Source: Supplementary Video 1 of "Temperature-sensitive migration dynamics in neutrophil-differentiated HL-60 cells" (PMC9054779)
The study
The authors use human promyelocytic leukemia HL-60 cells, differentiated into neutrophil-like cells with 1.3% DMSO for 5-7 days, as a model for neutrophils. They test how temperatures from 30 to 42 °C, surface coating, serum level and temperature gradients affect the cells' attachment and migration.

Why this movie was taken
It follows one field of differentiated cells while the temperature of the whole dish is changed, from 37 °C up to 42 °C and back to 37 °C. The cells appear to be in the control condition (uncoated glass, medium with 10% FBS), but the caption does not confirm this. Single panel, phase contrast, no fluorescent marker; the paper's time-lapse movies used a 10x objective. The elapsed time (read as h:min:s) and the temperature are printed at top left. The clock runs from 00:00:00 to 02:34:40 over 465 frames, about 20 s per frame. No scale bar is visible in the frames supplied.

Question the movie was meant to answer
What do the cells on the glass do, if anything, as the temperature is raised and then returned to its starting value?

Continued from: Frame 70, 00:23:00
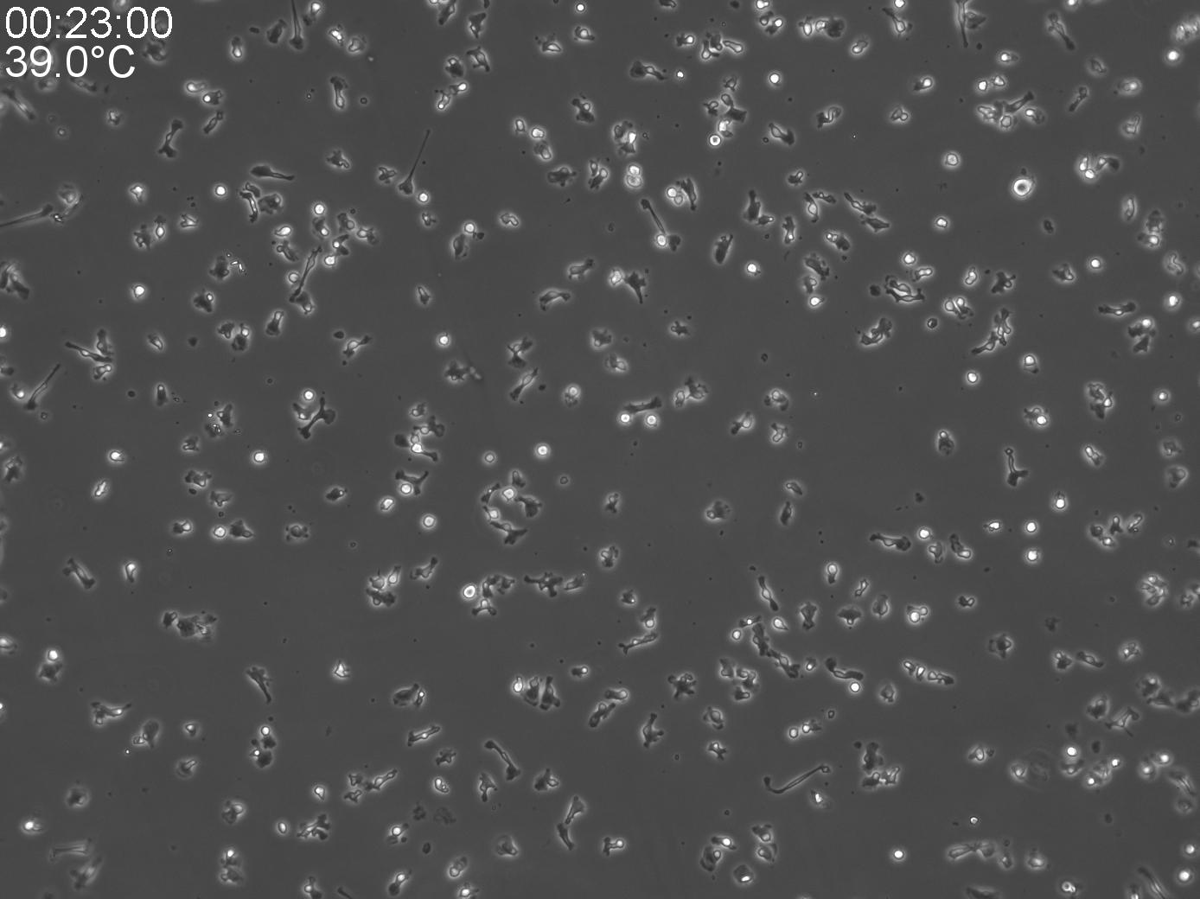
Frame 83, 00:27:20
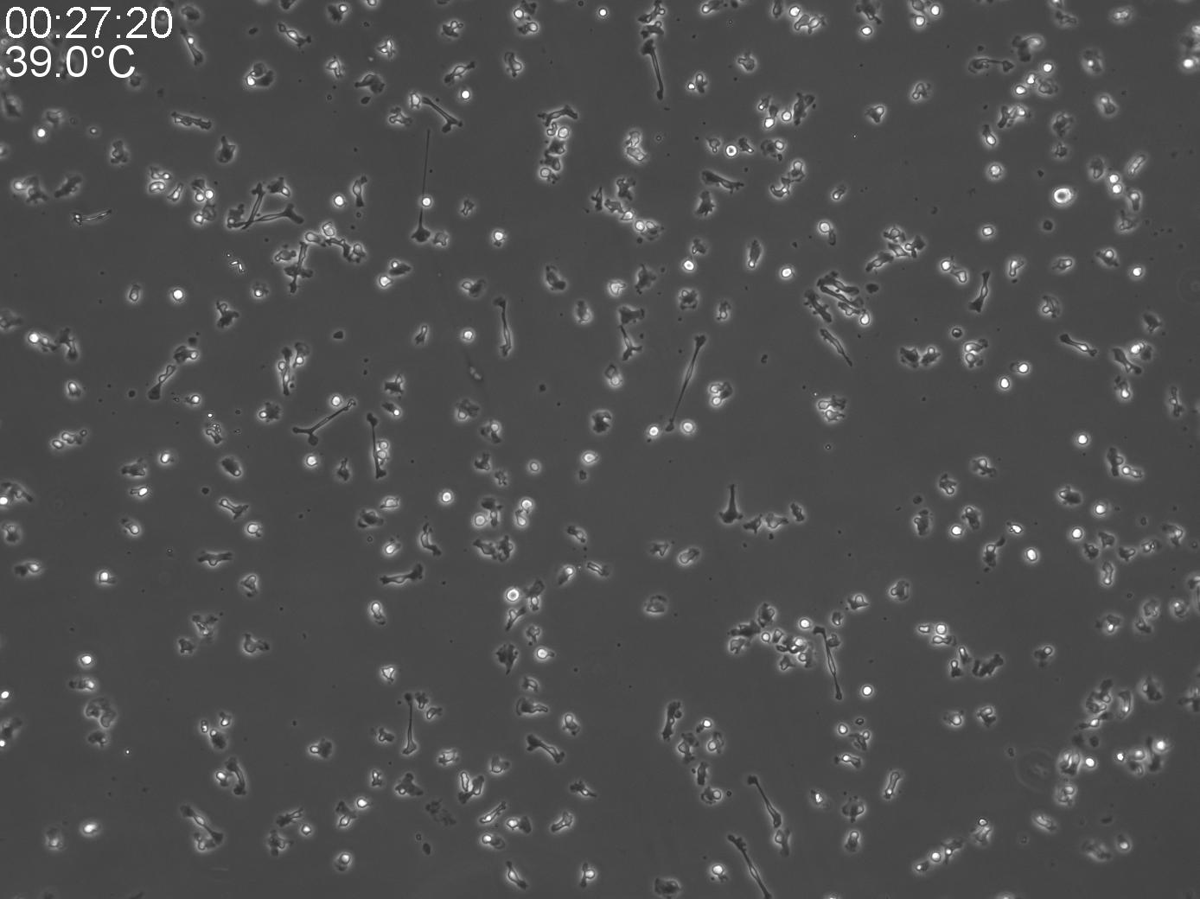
At a steady 39.0 °C, the neutrophil-like cells still grip, protrude and crawl in scattered directions. Several very long spans coexist at 27:20, which may hint that protrusion is outpacing rear release, but long cells were common earlier too, so this is not yet a demonstrated temperature response.

The clearest rear-release failure is in the upper left-centre. There a cell trails a straight, thin tether whose far end stays fixed throughout while its spread body advances, nearly doubling the tether's length. Actin-driven traction at the front probably continues, while adhesion at the far end resists contraction and the membrane is drawn out thin.

Just right of the field's centre, another cell stretches between 25:20 and 26:40 and is still long at 27:20. Lower down, one reaches its greatest length by about 25:20 and has lost its long span by 26:00, so release still works.

In the upper right, several elongated cells crowd side by side by 27:20; chance meetings could explain this. Round cells still drift together, except for the anchored one.

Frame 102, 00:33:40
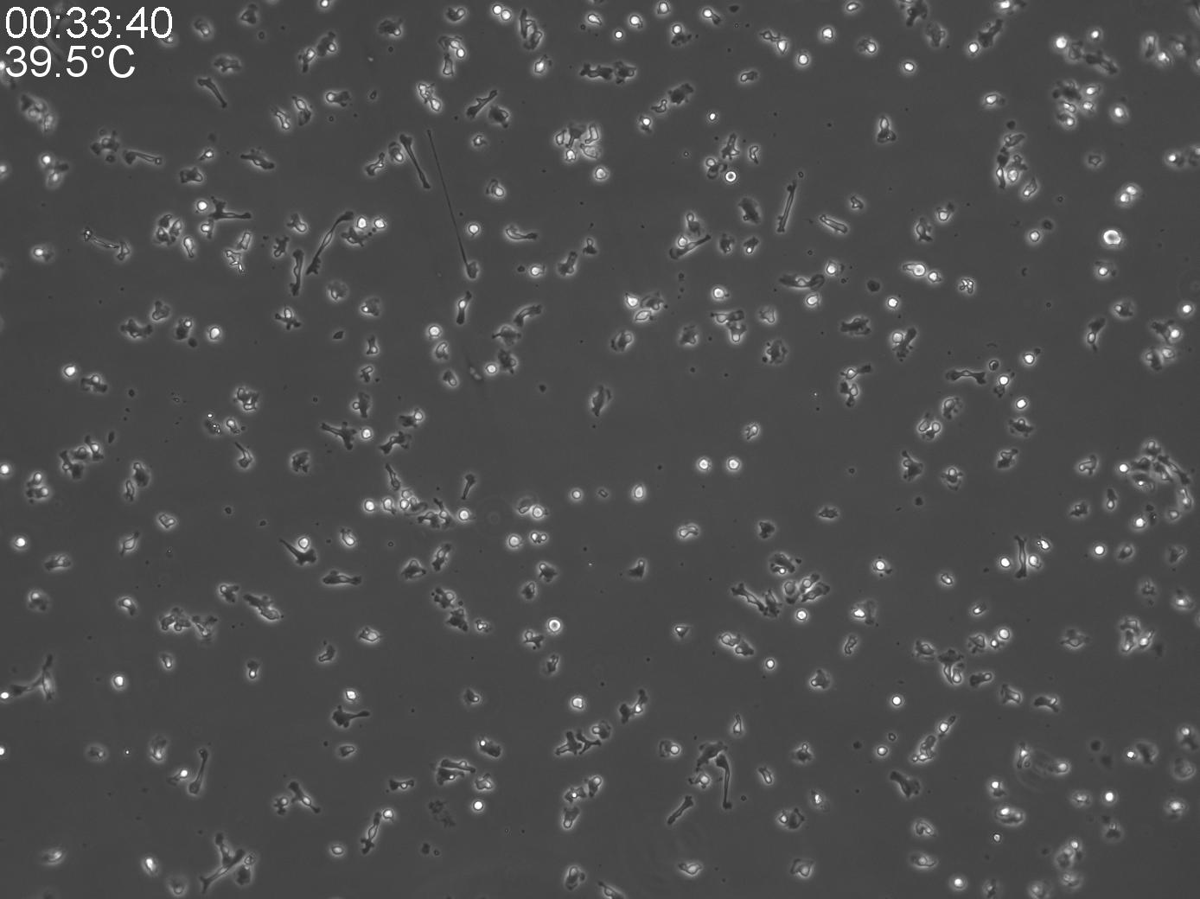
At 39.0 °C, rising to 39.5 °C by 30:40, most neutrophil-like cells still grip, stretch, release and crawl in scattered directions, but the balance has begun to lean slightly towards rounding. About 140 round, bright cells are in the field at 33:40, against about 110 at 37 °C, while spread cells still clearly outnumber them. The excess is small, so it could reflect mild loss of spreading in a few cells or the arrival of drifting ones. Very long spans are, if anything, fewer at 33:40 than at 27:20, which weakens my hint that protrusion was outpacing rear release.

The tethered cell in the upper left-centre keeps its far anchor throughout. It draws the tether longer until about 30:40, then swings sideways around that anchor at roughly constant length, as if on a leash. Tension in the membrane probably now balances the pull of the cell body. The body swings faster than the round cells drift, so crawling probably contributes, though flow may help.

The elongated cells crowded in the upper right have moved apart by 30:40, and a straight one among them shortens gradually between 29:20 and 31:40. Those contacts were therefore brief, and the cells can still free their rears.

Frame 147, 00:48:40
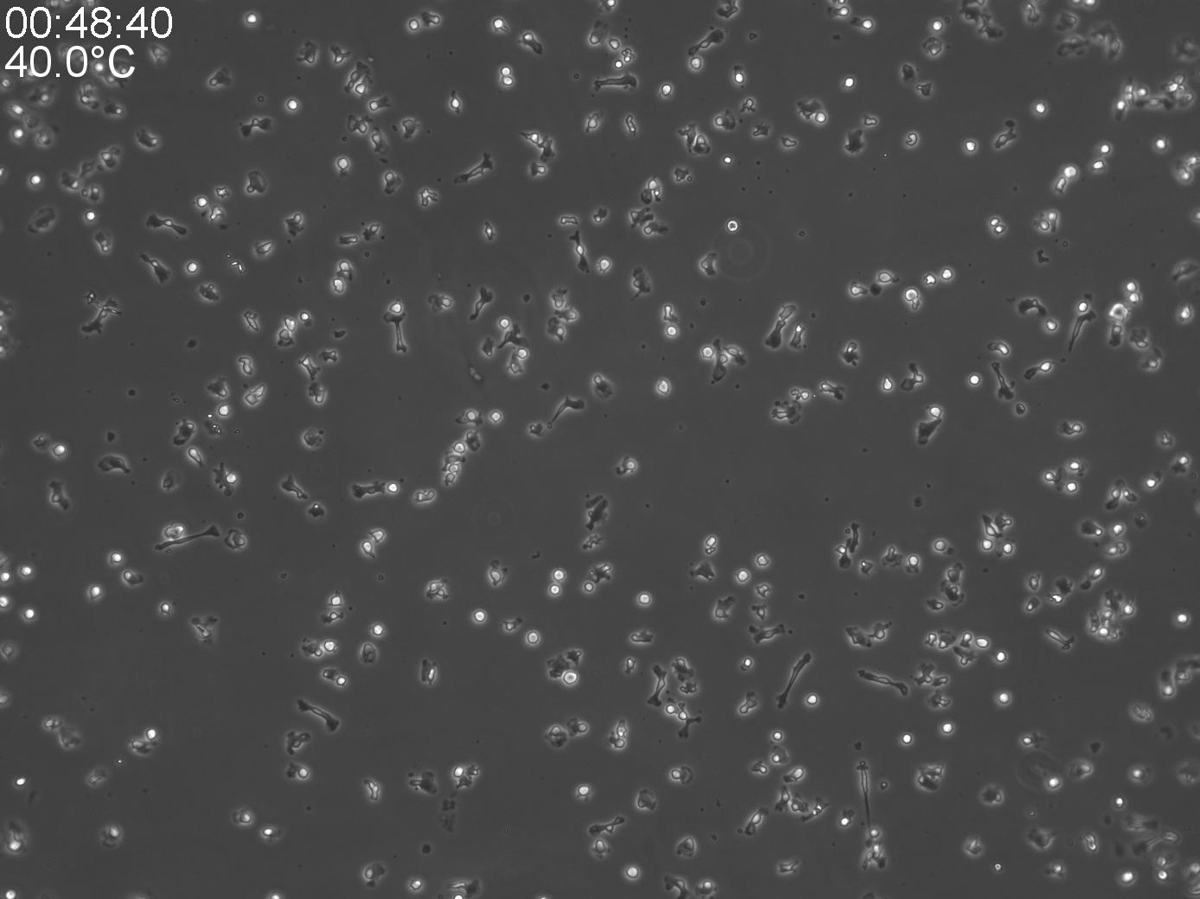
At 39.5 °C, and 40.0 °C from 40:00, a slow shift towards rounding is now measurable among the neutrophil-like cells: about 170 round, bright cells at 48:40, half as many again as at 37 °C, and the area covered by spread cells has shrunk. Some cells have therefore probably lost part of their integrin-held spreading. Those that stay spread are not slowed: they still move about one cell width per minute, as at 37 °C, so actin-driven protrusion and contraction in them seem intact.

Long spans still form and fail. The persistent tether in the upper left-centre is faintly visible at 36:00 and gone by 38:40, so it probably broke or its far anchor finally failed. Long cells are prominent at 36:00 and sparse at 38:40. At 40 °C, right of centre, a cell strung between two ends at 46:00 has lost that span by 48:40, while new dumbbells stand in the lower right.

The anchored round cell toward the right no longer holds its old place by about 37:00, so its grip probably ended. A larger, very bright round cell near the right edge is a different one: it keeps travelling, at a pace like that of the other round cells, as expected of a cell carried by flow.

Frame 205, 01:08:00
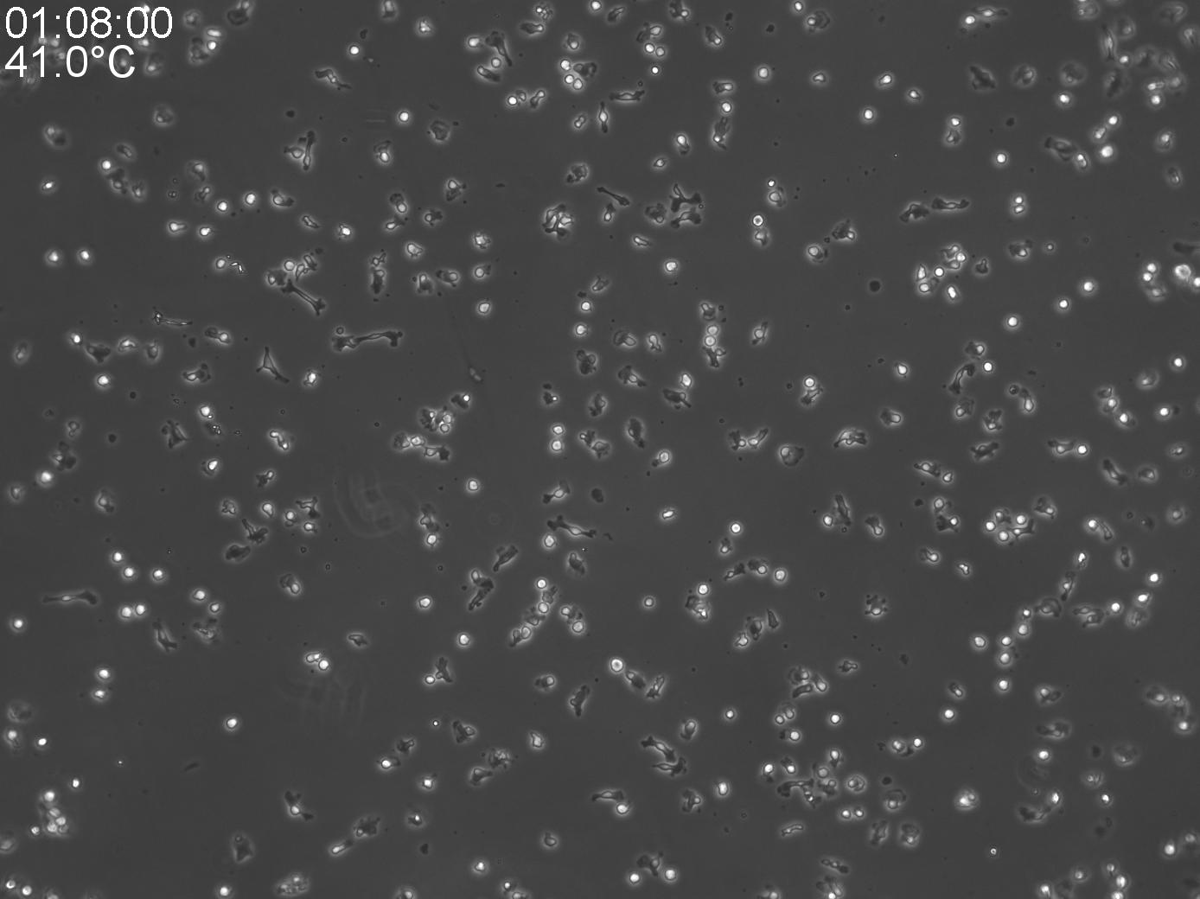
Rounding continues to build through 40.5 °C (from 50:00) and 41.0 °C (from 01:00:00): about 200 round, bright cells are present at 01:08:00, nearly twice the number at 37 °C, and round cells are now about as numerous as spread ones. Heat is the likely cause, through weaker integrin grip or less protrusion, though time in the dish could add to it. The cells that remain spread keep their 37 °C pace.

Protrusion and adhesion have not shut down. At 01:01:40 a straight dumbbell stands in the upper left and a very long cell stretches in the lower right. At 01:08:00 several dumbbells and a three-pointed cell remain in the left half, the latter probably pulled by three gripping ends at once. Cells in the right half are mostly short at 01:04:40 and 01:08:00.

The drift of round cells almost stops between about 52:00 and 58:00, then resumes. Just right of centre in the upper half, a small ring-like round cell stays almost fixed until 58:20 and then shifts about two cell widths by 01:08:00, more slowly than its drifting neighbours. Its stillness partly reflects the slack flow, but its lag once flow resumes suggests weak attachment.

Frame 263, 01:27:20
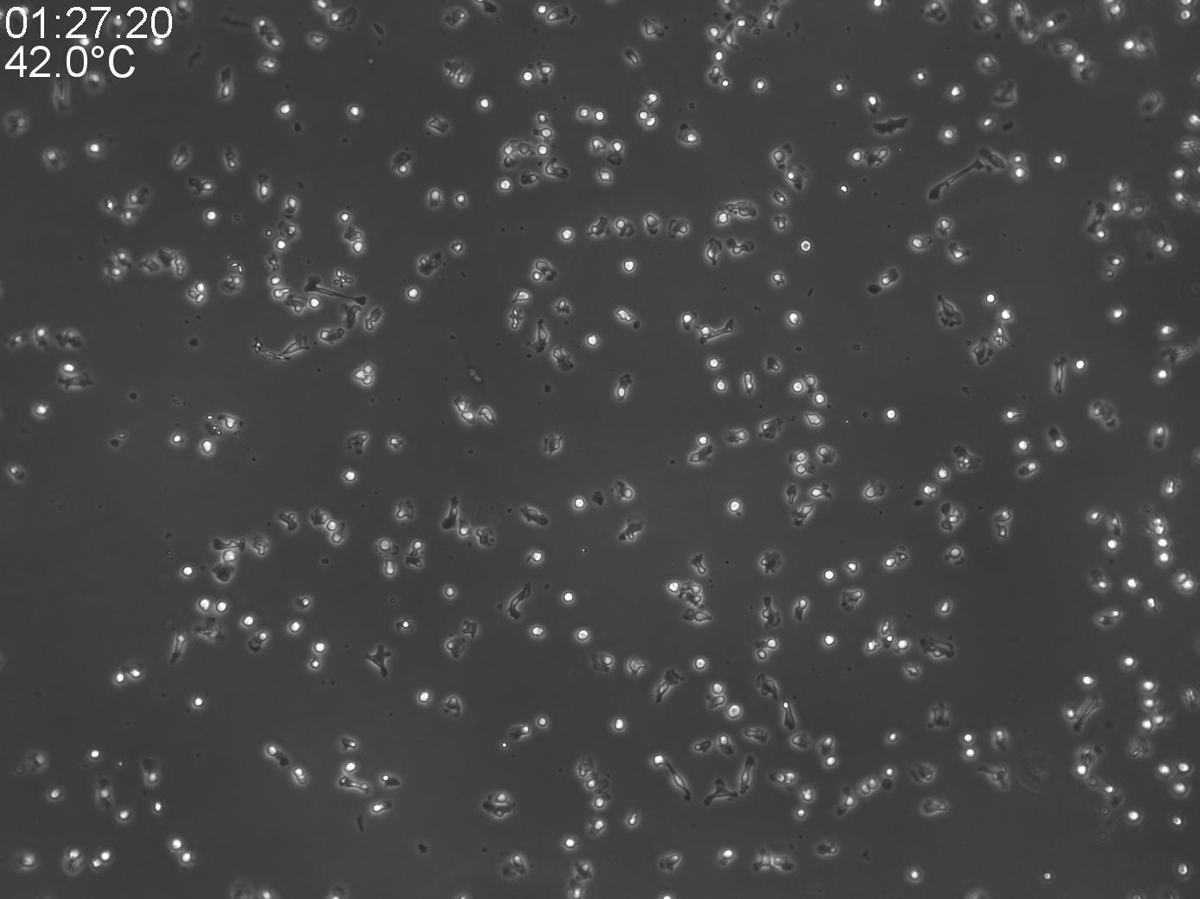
At 41.5 °C (from 01:10:00) and 42.0 °C (from 01:20:00), a high-fever temperature, round neutrophil-like cells come to outnumber spread ones. About 240 are present at 01:27:20, more than twice the 37 °C number, and spread cells cover only about half their initial area. Probably integrin grip weakens or fronts fail to extend, leaving cortical tension to pull cells into spheres. The response is far from uniform, and the cells still spread crawl only slightly more slowly than at 37 °C.

Those cells can still build spans. In the right half, long dumbbells stand at 01:11:20, 01:14:20 and 01:17:40. Long spans are sparse at 01:24:00, but by 01:27:20 a very long one stands in the upper right, another in the upper left, and cells with three or four arms sit lower down, probably pulled by several gripping ends.

The ring-like round cell right of centre stays fixed from 01:08:00 to 01:17:40 although its neighbours drift past at nearly half a cell width per minute, so it is truly holding the glass. It then slips a few cell widths, mostly at 42 °C and at about its neighbours' pace. Its hold has probably failed, but one cell cannot show that heat was the reason.

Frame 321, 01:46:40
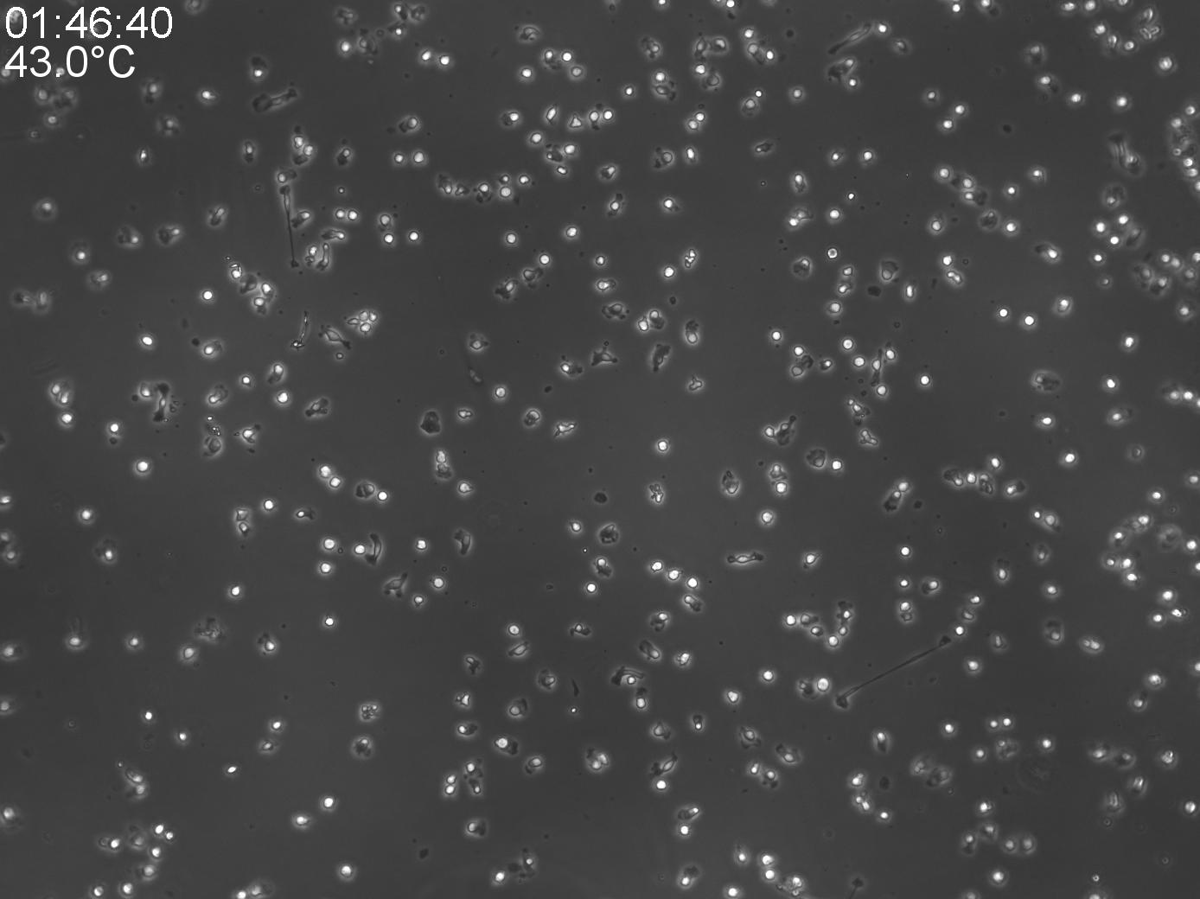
The dish passes 42 °C, reaching 42.5 °C by 01:30:00 and 43.0 °C by 01:40:00, and rounding accelerates at 43 °C. Round, bright neutrophil-like cells number about 285 at 01:46:40, roughly two and a half times the 37 °C count, and long spans are fewer. Cells still spread now take steps about a seventh shorter than at 37 °C, so protrusion or its coupling to adhesion is probably failing too.

One cell beside the ring-like cell shows the change directly: drawn out between two ends at 01:40:00, it shortens, keeps a small ruffling lobe until about 01:44:00, and is a smooth sphere by 01:46:00. Probably its last integrin contacts let go while cortical myosin tension rounded it up. Similar recoil occurred before warming, so what heat adds is probably that cells fail to spread again.

Some cells resist. In the lower right, one stays strung between two gripping ends from 01:30:40 to 01:46:40, swinging and finally becoming longest at 43 °C. In the upper left, a thin span persists from 01:43:20 to 01:46:40.

The ring-like cell moves one way until about 01:40:20, then partly back. Round cells around it reverse in the same way and at about the same pace, so the flow has turned and the cell is now largely carried by it.

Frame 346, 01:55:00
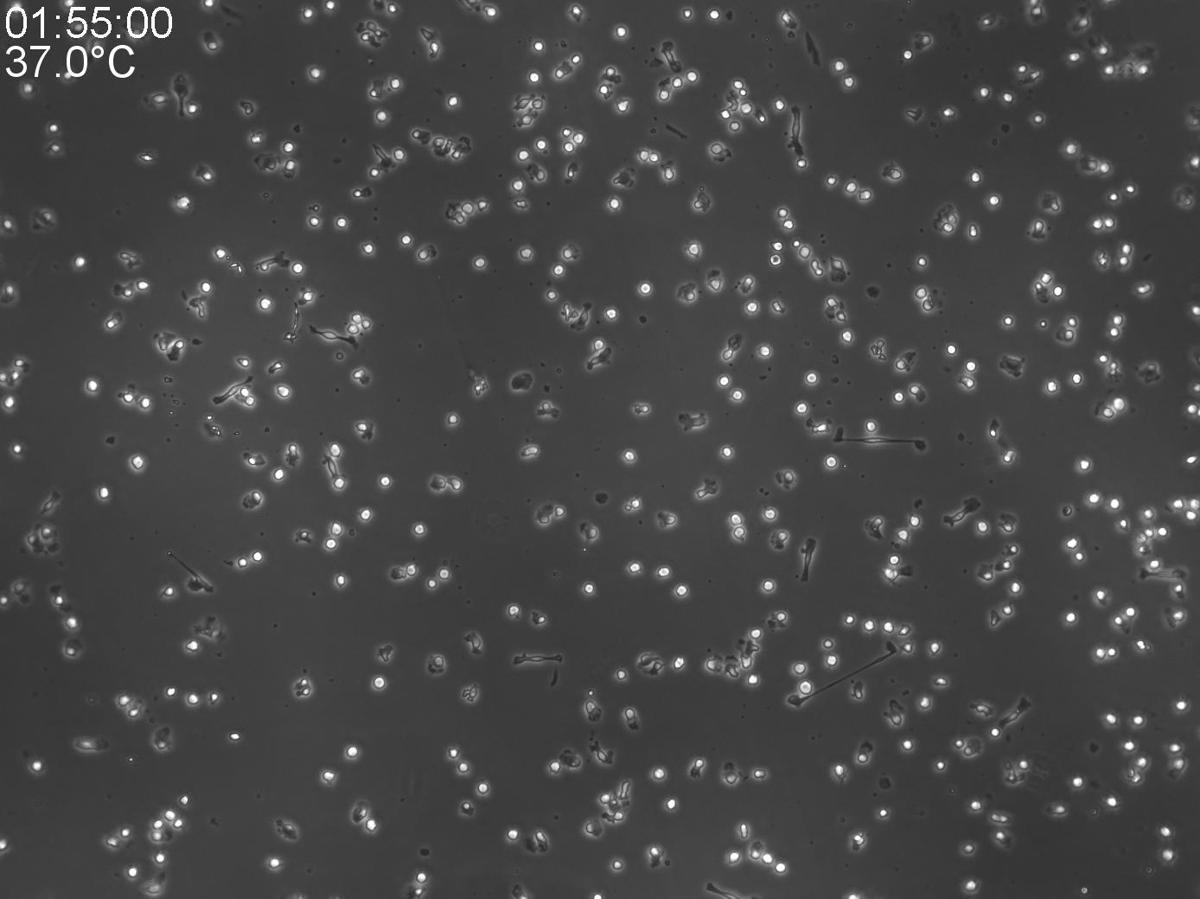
At 43 °C the neutrophil-like cells round up faster than at any earlier stage: round, bright cells climb from about 285 at 01:46:40 to about 330 by 01:53:00, three times the 37 °C number, and spread cells cover little more than a third of their initial area. Prolonged heat, rather than only the last half degree, probably matters, because the number keeps rising while the reading is constant. The cells still spread also take the shortest steps so far, about a fifth shorter than at 37 °C.

A few cells are strikingly resistant. Right of centre, a cell crowded among neighbours at 01:50:40 is a clear dumbbell by 01:52:20 and lengthens gradually through 01:55:00, so its two ends can probably still polymerise actin and bear tension at 43 °C. The old span in the lower right survives but is somewhat shorter, and both its ends have shifted past fixed specks in the direction that round cells now drift. The ring-like cell travels that way too, at nearly its neighbours' pace, so it has little grip left.

The reading falls from 43.0 °C at 01:54:40 to 37.0 °C at 01:55:00. Such a jump within 20 s is probably a set point that the dish lags behind.

